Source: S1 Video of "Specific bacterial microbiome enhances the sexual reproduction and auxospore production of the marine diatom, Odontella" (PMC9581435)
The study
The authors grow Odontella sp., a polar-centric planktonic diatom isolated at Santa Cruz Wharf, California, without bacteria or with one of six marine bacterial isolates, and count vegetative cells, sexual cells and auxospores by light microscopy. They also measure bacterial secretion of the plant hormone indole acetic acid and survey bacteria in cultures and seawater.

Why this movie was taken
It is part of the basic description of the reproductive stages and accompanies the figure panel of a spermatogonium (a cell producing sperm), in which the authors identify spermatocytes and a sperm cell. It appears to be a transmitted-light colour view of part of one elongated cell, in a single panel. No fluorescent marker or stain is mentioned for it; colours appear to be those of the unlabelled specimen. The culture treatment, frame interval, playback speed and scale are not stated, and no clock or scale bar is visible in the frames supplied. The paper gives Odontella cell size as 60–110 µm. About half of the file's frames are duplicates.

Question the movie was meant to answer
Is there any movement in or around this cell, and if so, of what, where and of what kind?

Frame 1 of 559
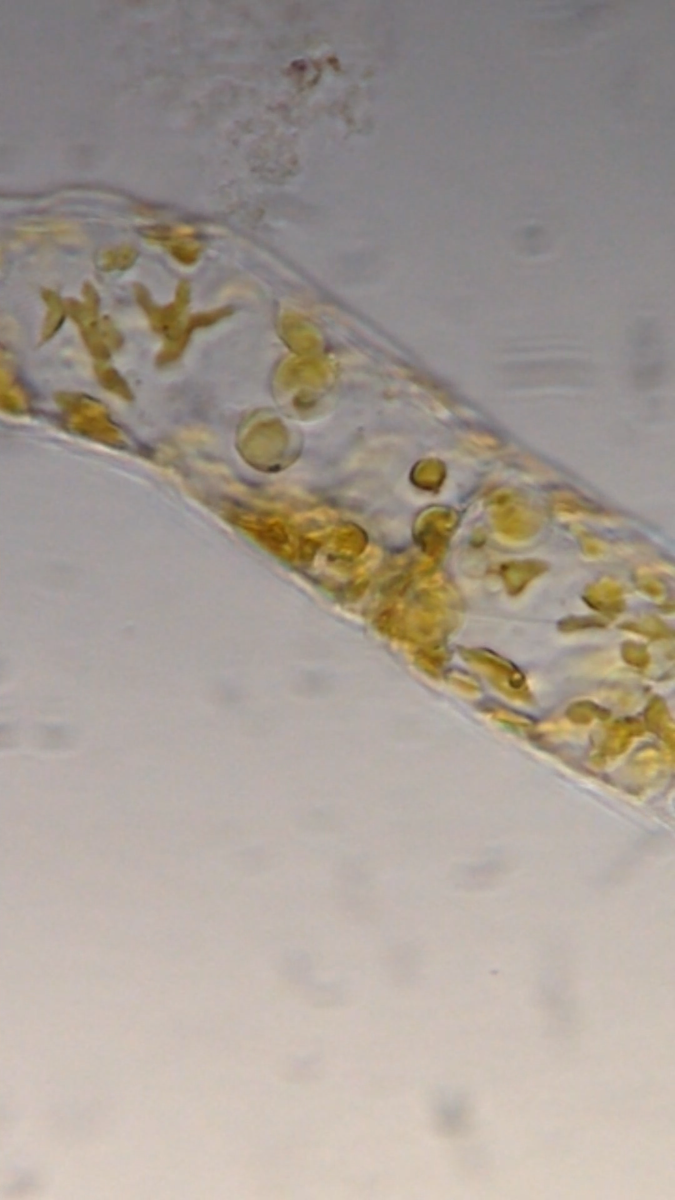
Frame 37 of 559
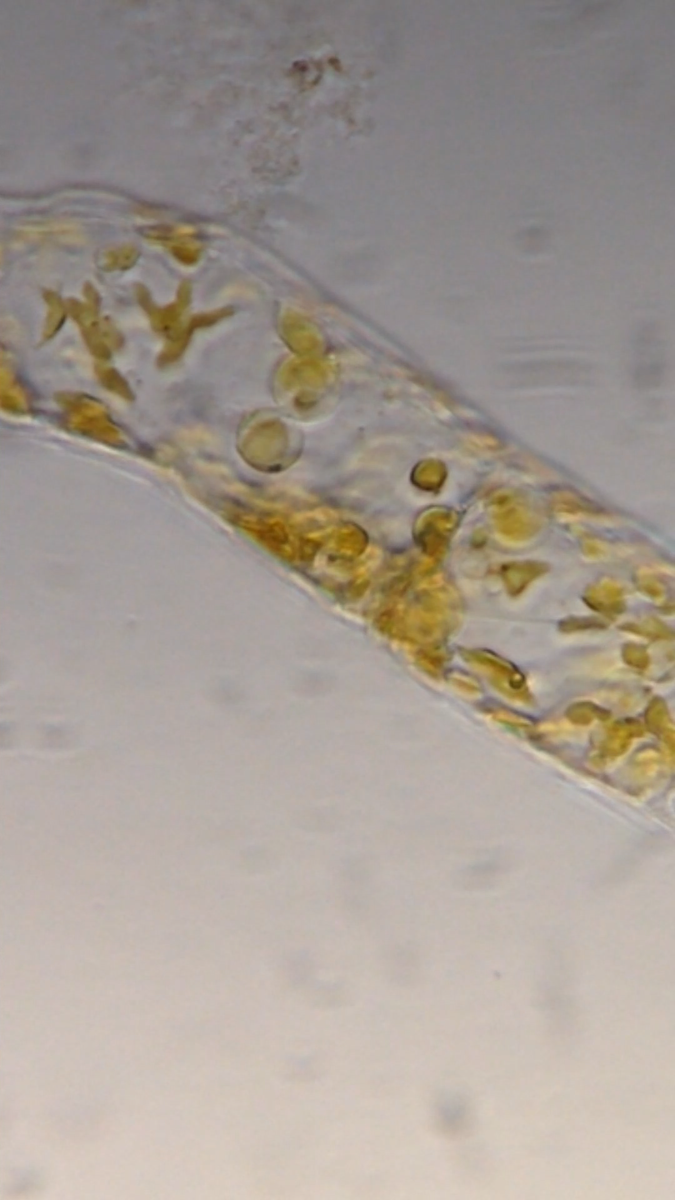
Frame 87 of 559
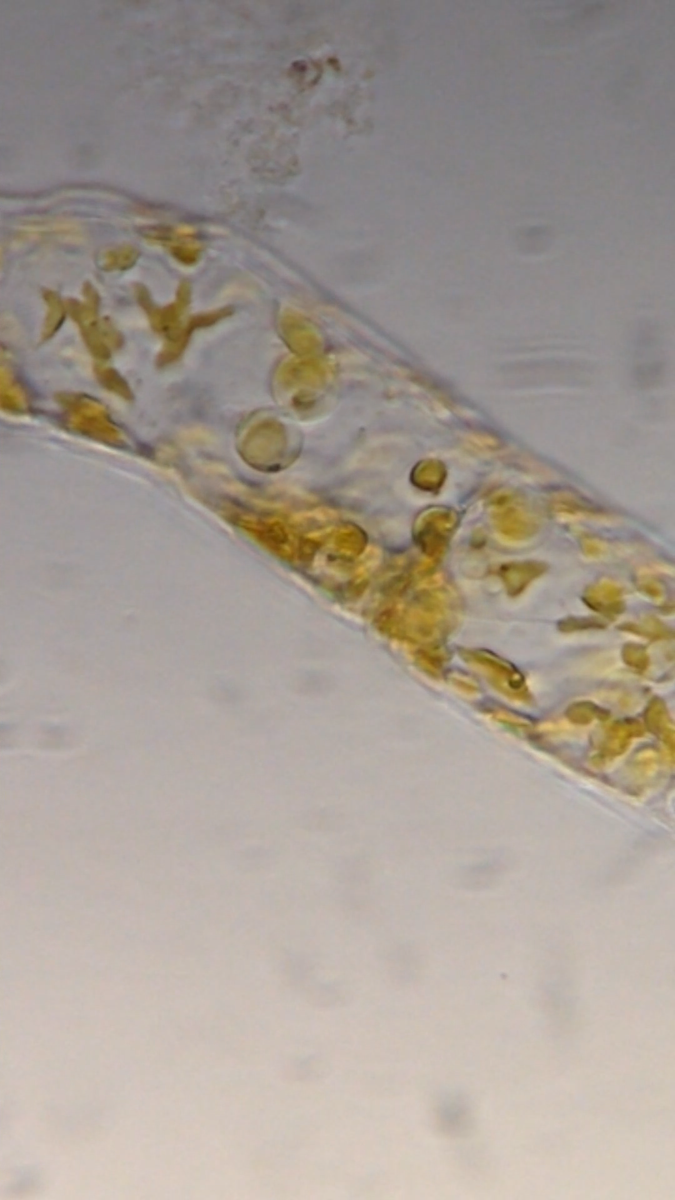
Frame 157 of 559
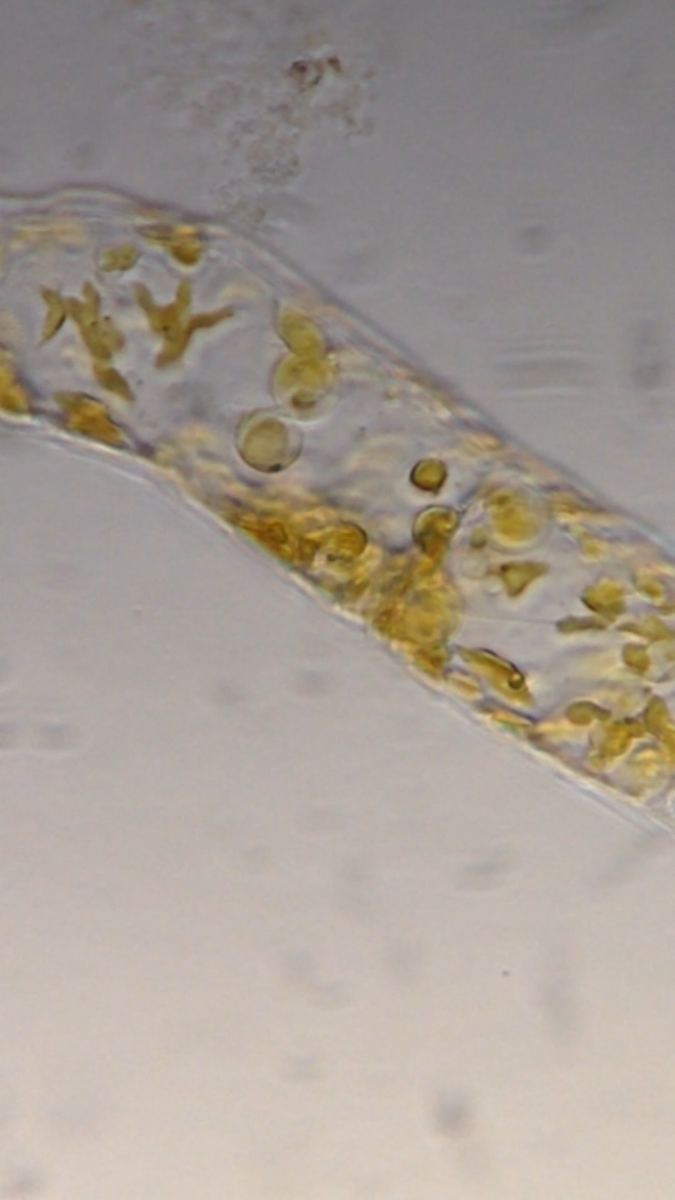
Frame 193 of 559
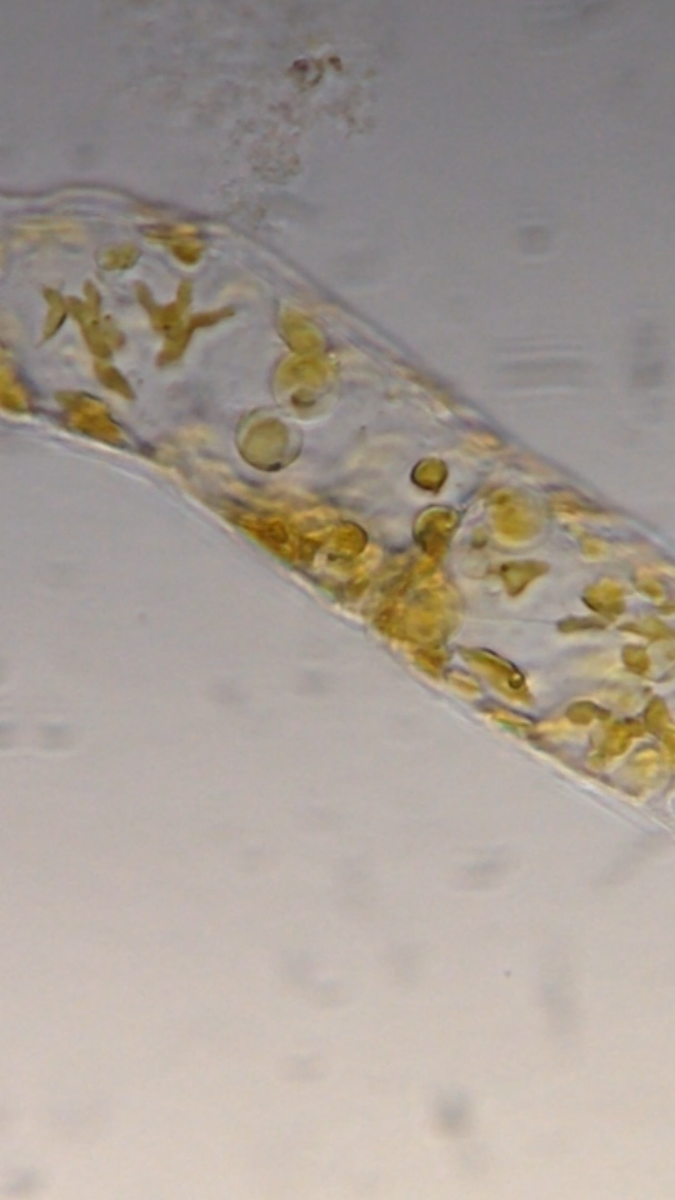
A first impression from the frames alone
A large body moves while a tiny speck in the same interior stays fixed, the reverse of free Brownian motion. Seen: the clear-rimmed body creeps by about a tenth of its diameter and turns. The tiny speck between it and the small dense body stays put, as do the vesicles by the triangular plastid. Specks of roughly similar apparent size outside the wall wander throughout. Established: in one fluid, smaller free particles diffuse faster. Inference: the small contents are anchored or set in a gel, while the large body is unusually free or is pushed by a local mechanical load. Freely jiggling granules are also what a cell with liquefied contents would be expected to show, so the stillness argues mildly against complete lysis. It does not prove the cell is alive.

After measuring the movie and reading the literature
Round body creeps while nearby speck barely moves
In one elongated diatom cell, one round body about 10 micrometres wide creeps smoothly by about 1 micrometre while a tiny speck beside it moves far less than specks in the water; this looks like a held speck next to a slowly carried body rather than large particles diffusing faster than small ones.

Three things could not be tested: how deep the speck lies, whether the cell is alive, and whether other cells do the same. There is one cell, no clock and no second movie.

The cell is an elongated male cell of Odontella, filmed by the authors to show a sperm tail. The first reader saw a large round body move while a speck beside it stayed still, the reverse of what size predicts in one fluid.

The body does move. It creeps about 1 µm, a tenth of its width, and turns a few degrees. Its steps keep their direction, and this survives masking its neighbour. It is one of four large bodies that I tracked; the other three do not creep like this. The two specks in the water wander as freely diffusing particles do and independently of each other. The interior speck moves one to three hundred times less in mean squared displacement. Two fainter spots in the clear interior are also restrained, so the count is three of three that could be tracked.

The speck is not strictly fixed. It shifts about 0.28 µm early in the movie, more than other features at that time. It is part of the specimen, since Fig 1C shows it in the same place with the cell turned.

My check also went against parts of my first reading. Ordinary features of the cell appear to jitter as much as the speck, so I cannot claim that it rattles in a cage. The synthetic fixed specks were too easy a comparison. The neighbouring body's creep largely disappeared when the moving body was masked. Over eight frames the speck and body cannot be ranked; from sixteen on the body is ahead.

What remains is simple. A free body of this size in water should move roughly 9 to 40 times more over eight frames than it does, on an estimated size ratio. So it is not unusually free: it is held back at short times and slowly carried at long ones. The small speck is held by something, which may be a strand, a membrane, the wall or a gel. The first reader's alternative of anchoring plus a local load therefore fits best, but the cause is untested, and stillness is no evidence on life or lysis.

The paper reports none of this. Confined and persistently moving particles are known in other protists, for example Acanthamoeba. An older study of movement in Odontella, cited in a check, could not be read. I rate this as an ordinary effect in a new setting, of low interest.

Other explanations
1. Both free in one water-like fluid: disfavoured, under 5%. Scaling outside specks by an estimated size ratio of 10-20 predicts a body MSD of about 0.5-1.4 px2 at lag 8; measured 0.033-0.058, 9-40 times less. The speck would also have to move 100-300 times more. Against this rejection: at lag 256 the body's 14 px2 is within the 13-26 predicted, from a single track with about two independent intervals.
2. Speck is a mark on the optics: under 2% (Fig 1C; it moves against the frame).
3. Speck stuck to a wall, membrane or strand, saying nothing about the interior fluid: about 45%, part of the preferred account.
4. Uniform gel in the clear interior: about 20%. For: 3 of 3 spots restrained. Against: depth unknown, and one large body still creeps.
5. Speck shift is a focus, background or registration effect: about 20%. For: other features shift up to 1.6 px late in the movie. Against: steady amplitude, agreement of colours, at most about 0.8 px elsewhere at the same time.
6. Body creep is drying, swelling, settling or drift under the coverslip rather than cell activity: cannot be separated.
7. Live versus lysed: cannot tell.

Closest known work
Nearest opened: PMC5155589, Acanthamoeba. Same: endogenous particles from hundreds of nm to several µm in a crowded protist interior, persistent motion, strong confinement when myosin II is blocked. Different: amoeba, many particles, drug tests. Left as new here: only that one diatom spermatogonium shows a creeping body next to restrained spots. Also opened: PMC9447881, Biddulphia spermatogenesis with residual bodies, no motion in the passages read; PMC3411613, Actinocyclus sperm and residual bodies, vigorous movement at release, and a citation to a 1986 paper on cellular movement in Odontella sinensis that I could not open. Search openings only, not opened: PMC5680342 (glass-like cytoplasm), PMC10939199 (active diffusion of large particles), PMC2737638 (thermal motion of embedded particles).

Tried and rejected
Withdrawn after a check: resolved caging of the speck, a normal size order at short times, and shared creep of the paired body (its box overlapped the moving body). Rejected: optical mark, common flow outside, exact duplicate frames. Failed: Gaussian fits of the plastid spot jumped between solutions; one script gave no output; two low-contrast interior candidates (contrast 0.8 and 2.0) could not be tracked and are not counted. Averaged images of the interior were used to check which spots are visible. The tail's motion was not measured.

